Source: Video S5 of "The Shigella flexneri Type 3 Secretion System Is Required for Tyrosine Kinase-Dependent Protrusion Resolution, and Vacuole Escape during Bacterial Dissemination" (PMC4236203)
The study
The authors infect monolayers of the human colonic epithelial cell line HT-29 with S. flexneri serotype 2a (strain 2457T) and track individual bacteria by live confocal microscopy, to test what the Type 3 Secretion System (T3SS), a needle that injects bacterial proteins into host cells, does during cell-to-cell spread.

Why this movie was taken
It is one of the tracking movies of the conditional mutant ΔmxiG/pmxiG (Ara withdrawal). MxiG is a needle component; it was supplied from an arabinose-inducible plasmid for the 30 min of invasion, then arabinose was removed and gentamicin added to kill extracellular bacteria. Yellow: membrane-targeted YFP marking HT-29 plasma membrane. Blue/cyan: CFP made by the bacteria. Single panel; spinning-disc confocal Z-stacks, shown as merged planes (basal planes probably left out). Frames 5 min apart, 36 frames, no printed clock; the methods say imaging began 2.5 h after infection. Scale bar 5 µm.

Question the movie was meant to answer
Where are the mutant bacteria relative to host plasma membrane over time, and how do the bacteria and the membrane around them change, if at all?

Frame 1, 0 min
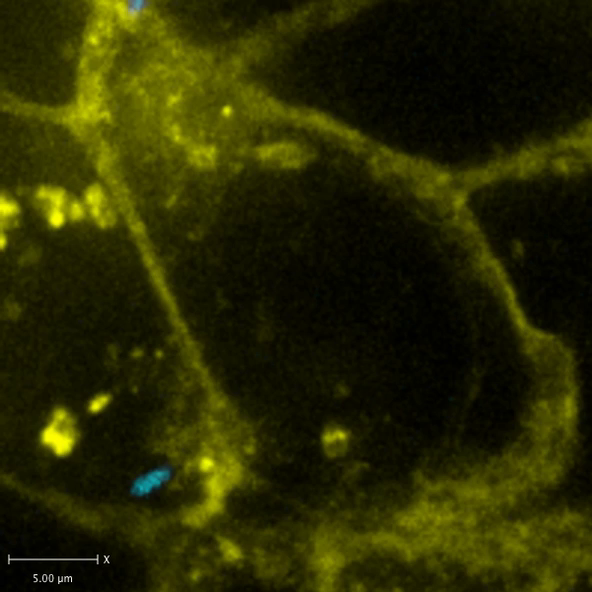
HT-29 cells form a tight colonic epithelial sheet, and membrane-targeted YFP outlines their shared borders as well as bright internal bodies, probably endosomes or other membrane stores. From other work, *Shigella* uses its T3SS to enter such a cell and break out of the entry vacuole. IcsA at one bacterial pole then recruits N-WASP and Arp2/3, and the actin tail drives the bacterium into the border. The resulting protrusion pushes into the neighbour, its neck collapses to a membrane tether (a vacuole-like protrusion), and cutting the tether leaves a vacuole with two host membranes, from which the bacterium must escape. Both the neck collapse and the escape depend on the T3SS (PMC4786538). Here MxiG was supplied for invasion and then withdrawn, so needles should become scarce as bacteria grow and divide, testing which steps of spread need secretion again.

About 2.5 h after infection, one CFP-expressing rod, about 2.4 µm long, lies inside the lower-left cell close to its border with the large central cell. No YFP membrane encloses it, so it is probably free in the cytosol, having completed entry and vacuole escape. A second bacterium sits at a junction at the edge of the field. The central cell contains no visible bacterium; its small YFP-ringed body lacks CFP and is probably a host vesicle. Actin is unlabelled, so motility must be inferred from displacement.

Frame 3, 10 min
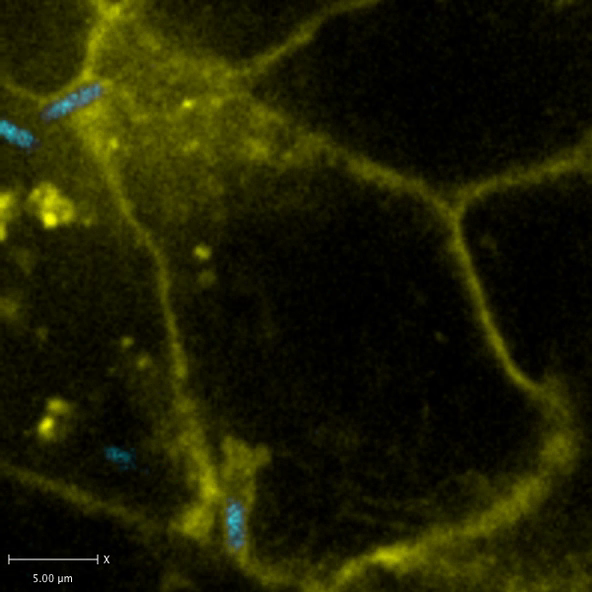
A bacterium is now pushing host membrane at the lower-left corner of the central cell. At 5 min a rod appears at the field edge, at the far end of a narrow tube whose two walls are marked by YFP. By 10 min a rod about 2.6 µm long sits inside a YFP-lined sleeve at the edge of the central cell. This is probably a protrusion, with actin growth driving the rod and stretching the membranes of donor and recipient together. A lobed YFP cap closes the sleeve nearer the lower-left cell, and the rod lies at the other end, so the cap may be the base of the protrusion and the rod its tip. The two frames may show one protrusion that shortened in between, or two, since the rod's path is unknown. No pinching-off is visible.

The original rod swings around and shifts about 2 µm without acquiring membrane, supporting a cytosolic position; its dimming probably means it left the focal planes. Near the upper-left junction, two rods also change position by micrometres. Withdrawing MxiG therefore probably spares motility, as expected if IcsA-driven actin assembly needs no fresh secretion.

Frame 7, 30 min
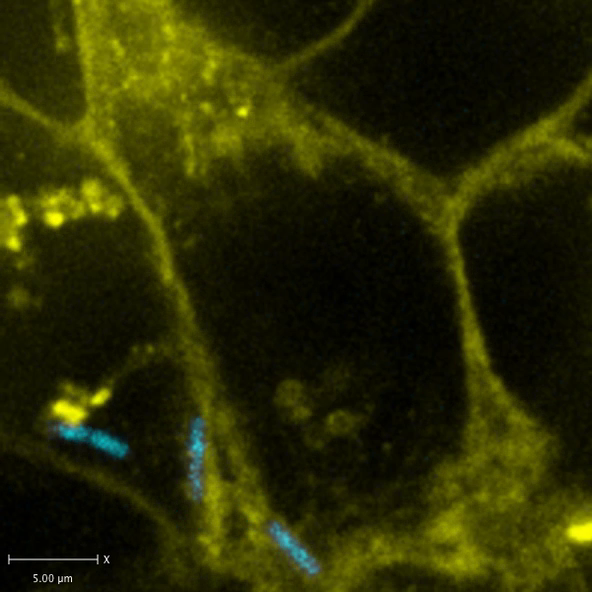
The bacteria are still growing and moving, but only one stays in a membrane-bound structure. That rod remains in the narrow YFP-lined tube at the edge of the central cell, barely moves from 15 to 20 min, then shifts about 2.5 µm away from the cap with the tube still trailing behind it. The tube is therefore probably the stalk of a protrusion whose tip is the bacterium, and the capped end its base near the lower-left cell. Neither pinching-off nor escape is clear.

In the lower-left cell, the original rod lengthens to over 4 µm and narrows at its middle, so it is probably preparing to divide, which would dilute the remaining MxiG, although better focus may add to its apparent length. Another rod reaches the border by 15 min, slides along it and ends on that cell's cytosolic face without a sleeve. A third noses into the cell corner at 25 min and is gone by 30, consistent with continued actin-based motility.

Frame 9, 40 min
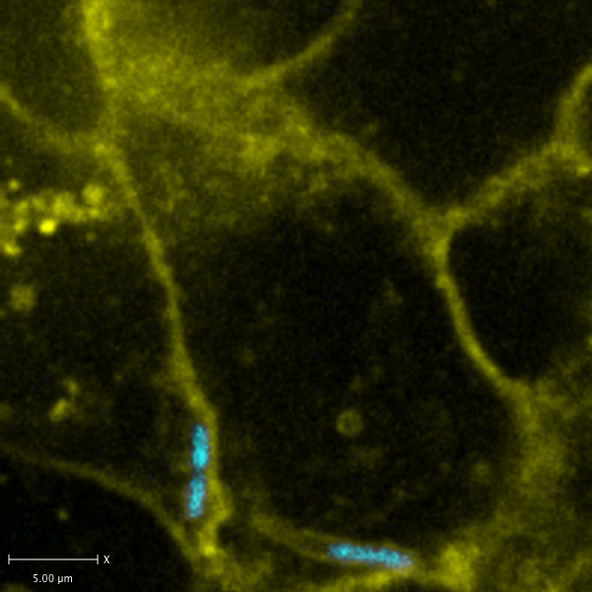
The bacteria are still dividing and moving. The rod on the lower-left cell's side of the border fades at 35 min, then reappears by 40 min as two roughly 2.5 µm halves joined at a clear waist, so it is probably in late division. Its daughters would share whatever needles remain from the arabinose pulse. No YFP sleeve surrounds them, so they are probably still cytosolic.

The membrane-bound rod first slips back about 2 µm, closely lined by YFP at 35 min, then by 40 min lies nearly 6 µm along the central cell's lower edge, if it is the same bacterium. A YFP-walled tube tapers behind it, strengthening the stalk reading. Probably it remains in a protrusion lengthened by actin, neither sealed into a vacuole nor free, although adjoining cell borders could mimic those walls.

The original rod shortens to one piece, then vanishes. Nearby YFP bodies dim too, so a focal change explains this as well as division does.

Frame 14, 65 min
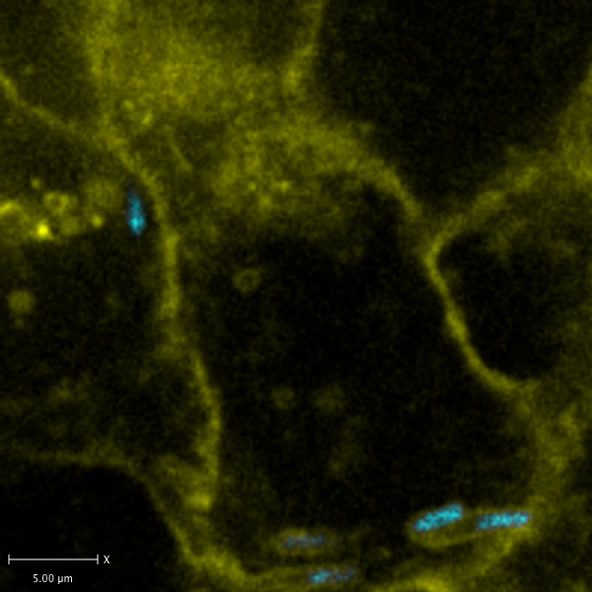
The cytosolic and membrane-bound bacteria are now behaving differently. In the lower-left cell, the dividing pair bends at its waist and separates by 55 min. One daughter travels about 6 µm per 5 min along the border, then stalls beside the YFP-rich bodies; the other leaves view. Division and probably actin-based motility therefore persist after MxiG withdrawal.

Along the central cell's lower edge, the enclosed rod also appears to divide, its two halves hinging inside a YFP-lined pocket at 50 min. Another enclosed rod shows up beside it from 45 min, too suddenly to come from that division, so a further bacterium has probably arrived or come into focus. One rod tilts beyond the visible sleeve at 55 min, resembling an escape, but by 65 min two rods share one elongated YFP outline. The other rod, if I follow it correctly, slips back more than 6 µm toward the lower-left cell by 60 min, in its own YFP oval that a thin YFP thread still joins to the pair. In other work the protrusion neck collapses into such a tether, making a vacuole-like protrusion that is later cut free (PMC4786538). These enclosures are therefore probably tethered, not finished vacuoles, although the thread is no longer visible at 65 min. At that time a further rod lies in a YFP-walled channel below them, probably a new protrusion.

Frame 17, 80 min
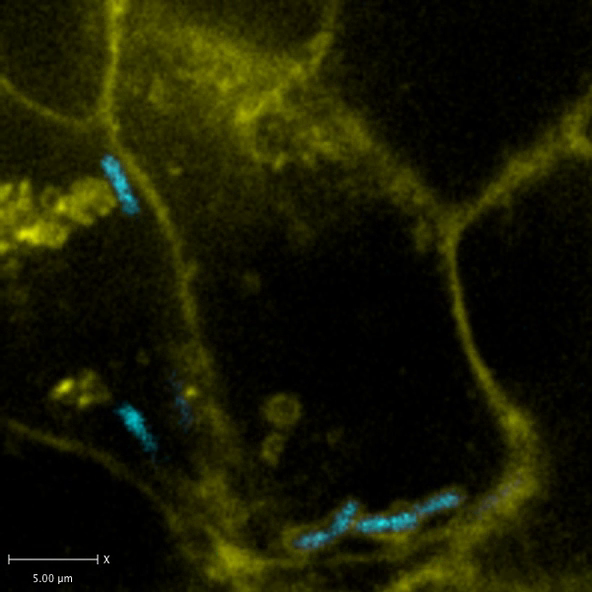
Another bacterium pushes along the central cell's lower edge and joins those already enclosed, and none gets out. The rod in the YFP-walled channel advances about 2.7 µm by 70 min and 5 µm more by 75 min, the channel trailing back toward the lower-left cell's corner, so protrusion still works after MxiG withdrawal. It ends alongside the earlier pair, which changes from a roomy shared outline to a stepped, tightly lined chain by 70 min. At 80 min the lined chain is about 9 µm long and the gap to the neighbouring oval has closed. The faint rod in that oval brightens into a bent, roughly 4 µm form with two arms, so it is probably dividing inside its compartment, although better focus contributes. A thin YFP strand still runs beneath the chain toward the donor corner, probably a tether, which favours unresolved protrusions. Whether the chain is one lobed compartment or several is unresolved. Continued growth without release fits a shortage of working needles; it does not prove it.

In the lower-left cell, the rod beside the YFP-rich bodies stays pressed near the border without a sleeve, probably cytosolic but stalled. A separate rod appears at that cell's lower corner at 75 min, and one lies several micrometres away inside the cell at 80 min. If they are the same bacterium, motility persists.

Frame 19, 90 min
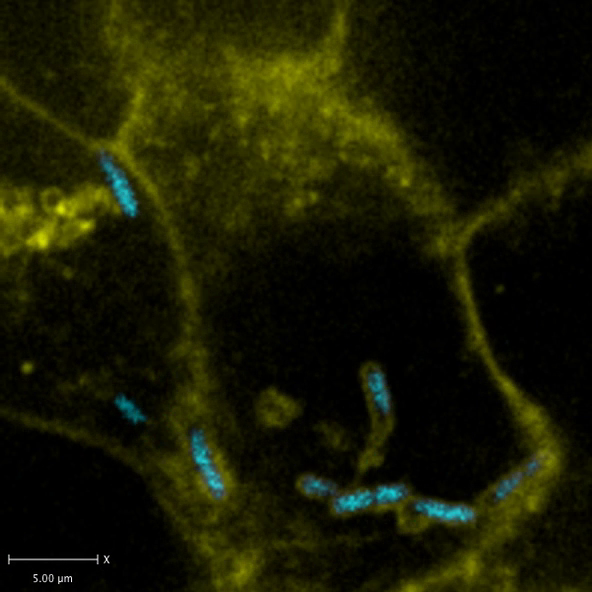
The membrane-bound bacteria are still trapped, but at least one can still deform its compartment. By 85 min a rod has reached the tip of a YFP-lined tube that rises from the chain into the central cell. By 90 min the tip is about 3 µm further on, with several micrometres of tube behind it, lobed and narrowing toward the chain. Probably actin assembly on donor cytosol carried inside the membrane pushes the rod outward, so it moves without breaking free; drag on a flexible tether is an alternative. A mutant lacking one T3SS effector, IpgB1, also divides and resumes motility inside vacuole-like protrusions, which branches them (PMC8903249); the tube fits that picture. A thin YFP strand still runs from beneath the chain toward the donor corner at 85 min and is faint by 90, so at least part of the cluster is probably still tethered.

The chain folds side by side at 85 min and stretches out again by 90 min, its segments still closely lined, including a clearer rod at the far corner.

In the lower-left cell, the faint border rod advances and sits against the central cell's YFP-rich border, perhaps starting a protrusion. The rod beside the YFP-rich bodies stays put.

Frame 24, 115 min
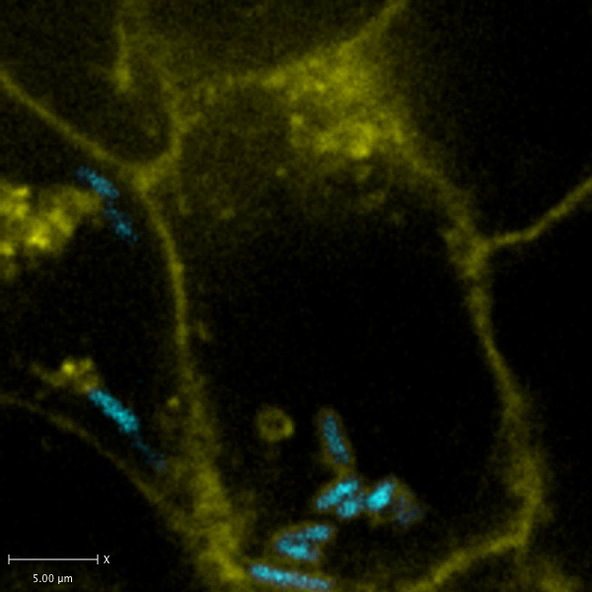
The enclosed bacteria are being drawn together, and none clearly breaks out. The tethered rod swings round at 95 min and by 100 min stands about 8 µm from the cluster, joined to it by a YFP-lined tube. It dims but stays out until 110 min, then by 115 min sits almost against the cluster with little tube left. A side arm holding another rod also shortens. Probably actin pushing faltered and membrane tension reeled the tubes in, although tilting out of plane could exaggerate this. Such recoil favours connected compartments over separate vacuoles.

The chain folds into side-by-side rods, still YFP-lined, and a pair that appears below it at 100 min lies in its own snug outline.

The border rod is probably starting a fresh protrusion. It jumps almost 5 µm along the border by 95 min, then creeps about a micrometre or less per 5 min round the lower corner, and by 115 min, a little over 4 µm long, it lies along the central cell's lower edge with YFP on both sides. In the lower-left cell, the upper rod beside the YFP-rich bodies constricts into two segments, so it was stalled but still dividing.

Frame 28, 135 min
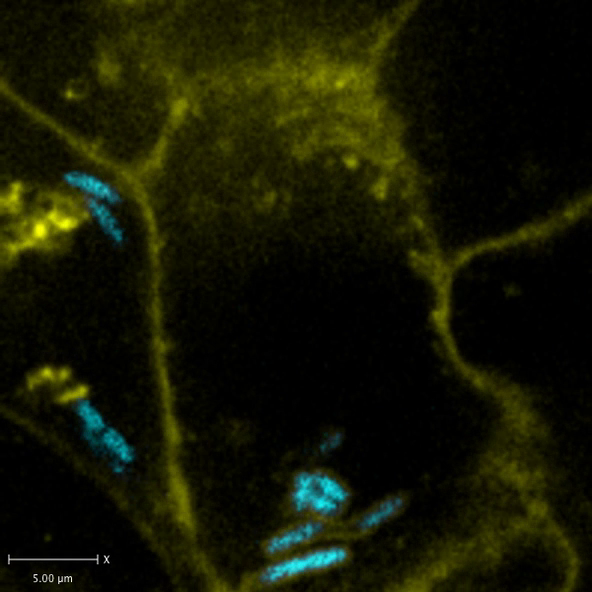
The enclosed bacteria are crowding into tighter compartments, and I see no clear release. The rod that was reeled in is still YFP-lined at 120 min, joins the cluster by 125 min and leaves only a faint rod just outside it at 135 min. That rod shows little sleeve, but it is so dim, probably out of focus, that escape cannot be claimed. The cluster rounds into a ball about 3 µm wide, its rods packed inside one YFP outline. Membrane tension probably folds dividing bacteria together when they cannot disperse.

Below it, two rods end up about 5 µm apart, centre to centre, with YFP-walled membrane running between them. If they are the earlier pair, the daughters separated within a stretched compartment, which further supports connected compartments.

The former border rod has now probably spread into the central cell: it is the lowest rod of the group, YFP-lined from 120 min and nearly 5 µm long by 135. Its lining tapers back to the lower-left cell's corner, so it is probably in a protrusion still joined to the donor. Entry into the neighbour therefore still works; what fails comes later.

In the lower-left cell, both remaining groups are unsleeved. The upper pair overlaps and barely moves; a different rod below it thickens into two overlapping segments, so it is probably dividing.

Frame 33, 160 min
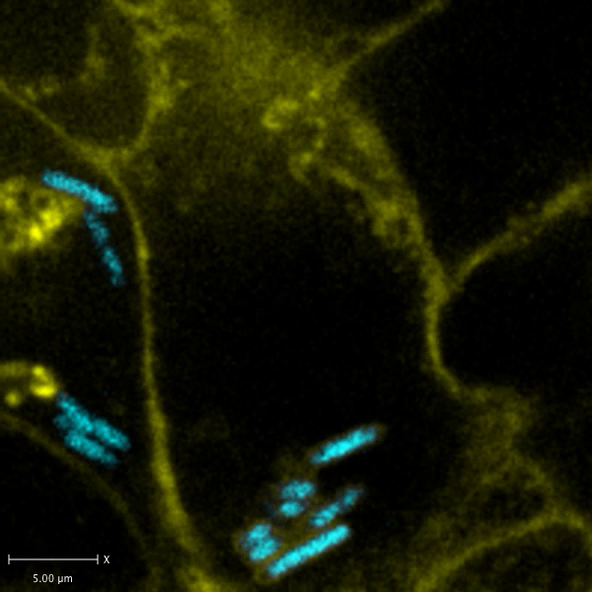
The enclosed bacteria are still growing without getting out, and the possible escapee at 135 min now looks trapped: by 140 min the rod, back in focus, is lined by YFP and joined to the cluster by a narrow membrane neck. It holds that position and reaches about 4 µm by 160 min, when the neck is fainter; whether it has been cut is unclear.

The packed ball opens into parallel rods by 150 min, then into shorter, separate segments with YFP between many of them. Division and tilting probably both contribute, with membrane folding around the daughters. The two spread rods below draw together by 150 min, again fitting connected, elastic compartments.

In the lower-left cell, the lower group resolves into two side-by-side rods, and one of the upper pair swings out as both lengthen. None acquires a sleeve, but none travels far either. Persistent motility, which I inferred earlier, therefore does not describe these late cytosolic bacteria; actin assembly or free space may now be limiting.

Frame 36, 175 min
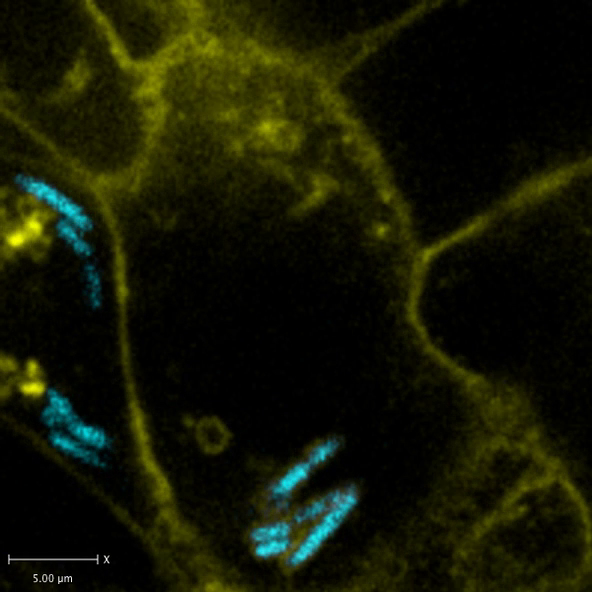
The enclosed bacteria are still growing and dividing without breaking out. The rod beyond the narrow neck swings back until its rear nearly touches the cluster, which fits a connection that was never cut. It lengthens to almost 5 µm and narrows at its middle by 175 min, still lined by YFP, so it is probably dividing inside its membrane. The other rods stay YFP-lined, two of them now converging at their tips; the short segments that fade between them have probably left focus. A short YFP strand runs from the base of the cluster toward the lower cell border at 165 and 170 min and is weak at 175, possibly a remaining tether. A YFP ring about 2 µm wide nearby contains no CFP and is probably a host vesicle, not an emptied bacterial vacuole.

In the lower-left cell, one upper rod resolves into two segments, a likely division, but the bacteria mostly shift along with the cell border and remain unsleeved.

By the end of the movie, growth has outlasted spread: bacteria entered the neighbour but multiply in membrane without clear release. The lingering connections suggest that many stalled before a free vacuole formed, so needles may be needed to resolve the protrusion as well as to escape; wild-type and re-induced controls would have to show it.

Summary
*Shigella* normally enters a colonic cell by T3SS, reaches the cytosol, and uses IcsA-driven actin assembly to push into a neighbour. The protrusion's neck collapses to a tether, the tether is cut, and the bacterium must escape a double-membrane vacuole (PMC4786538). Here MxiG was supplied only for invasion. At 0 min (about 2.5 h after infection) a rod lay unsleeved in the lower-left HT-29 cell, so entry and vacuole escape had probably succeeded. A second rod occupied a YFP-lined tube at the central cell's edge by 10 min and lay along its lower border at 40 min, probably in a protrusion. More followed: one along a YFP-walled channel from 65 to 75 min, and one that slid round the donor corner from 90 to 120 min. Enclosed rods divided, and their membrane tightened into a lined chain by 80 min. One rod stretched a tube about 8 µm from the cluster by 100 min, then was drawn back by 115 min. The enclosed group packed into a ball by 135 min, opened into parallel rods by 150 min, and was still YFP-lined at 175 min. Cytosolic bacteria moved early; those left in the lower-left cell then multiplied almost in place.

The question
The movie answers this partly. Bacteria repeatedly cross into the central cell inside host membrane and then stay lined by YFP to the end (80, 135, 175 min), while rods remaining in the lower-left cell stay unsleeved. The membrane tightens, stretches, folds and recoils; I saw no clear release, and the apparent exits at 55 and 135 min did not hold up. By contrast, in the study's wild-type Video S1 one rod loses its YFP lining about 60 min after first protruding. YFP threads or strands at 60, 85 and 165–170 min suggest many compartments are tethered, vacuole-like protrusions, so the block probably includes protrusion resolution as well as escape. What remains unclear is whether any compartment is fully sealed, and individual identities are uncertain because bacteria leave focus. Blaming needle loss requires many tracked bacteria and an arabinose-maintained control.

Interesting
1. Enclosed bacteria keep growing for nearly two hours (65–175 min). Their visible CFP area about doubles by 115 min, partly through new arrivals, but is nearly flat after 120 min, while that in the lower-left cell roughly doubles from 120 to 165 min. Trapped donor cytosol might feed them through open necks, and confinement might slow them; overlap and focus also hide bacteria. Growth is fairly certain, its source and slowing are guesses. Compare single-bacterium growth rates in both populations, with a cytosolic dye and galectin-3 to report leakage.

2. A YFP-lined tube extends and then recoils (85–115 min). This suggests actin pushing from inside against membrane tension, in compartments that remain connected. An *ipgB1* mutant likewise branches its protrusions by dividing and resuming motility inside them (PMC8903249). Confidence is moderate, since tilting could exaggerate it. Image LifeAct with faster, full Z-stacks, bleach YFP in the tube to test continuity, and inhibit Arp2/3.

3. Cytosolic bacteria become nearly stationary, with daughters side by side near YFP-rich bodies (120–175 min). Actin tails may fail, crowding may limit them, or septin cages or autophagy may hold them, since in other work the T3SS effector IcsB blocks autophagy and septin caging (PMC8302635). The slowing is likely, its cause speculative. Image actin, SEPT7 and LC3, and re-induce MxiG.

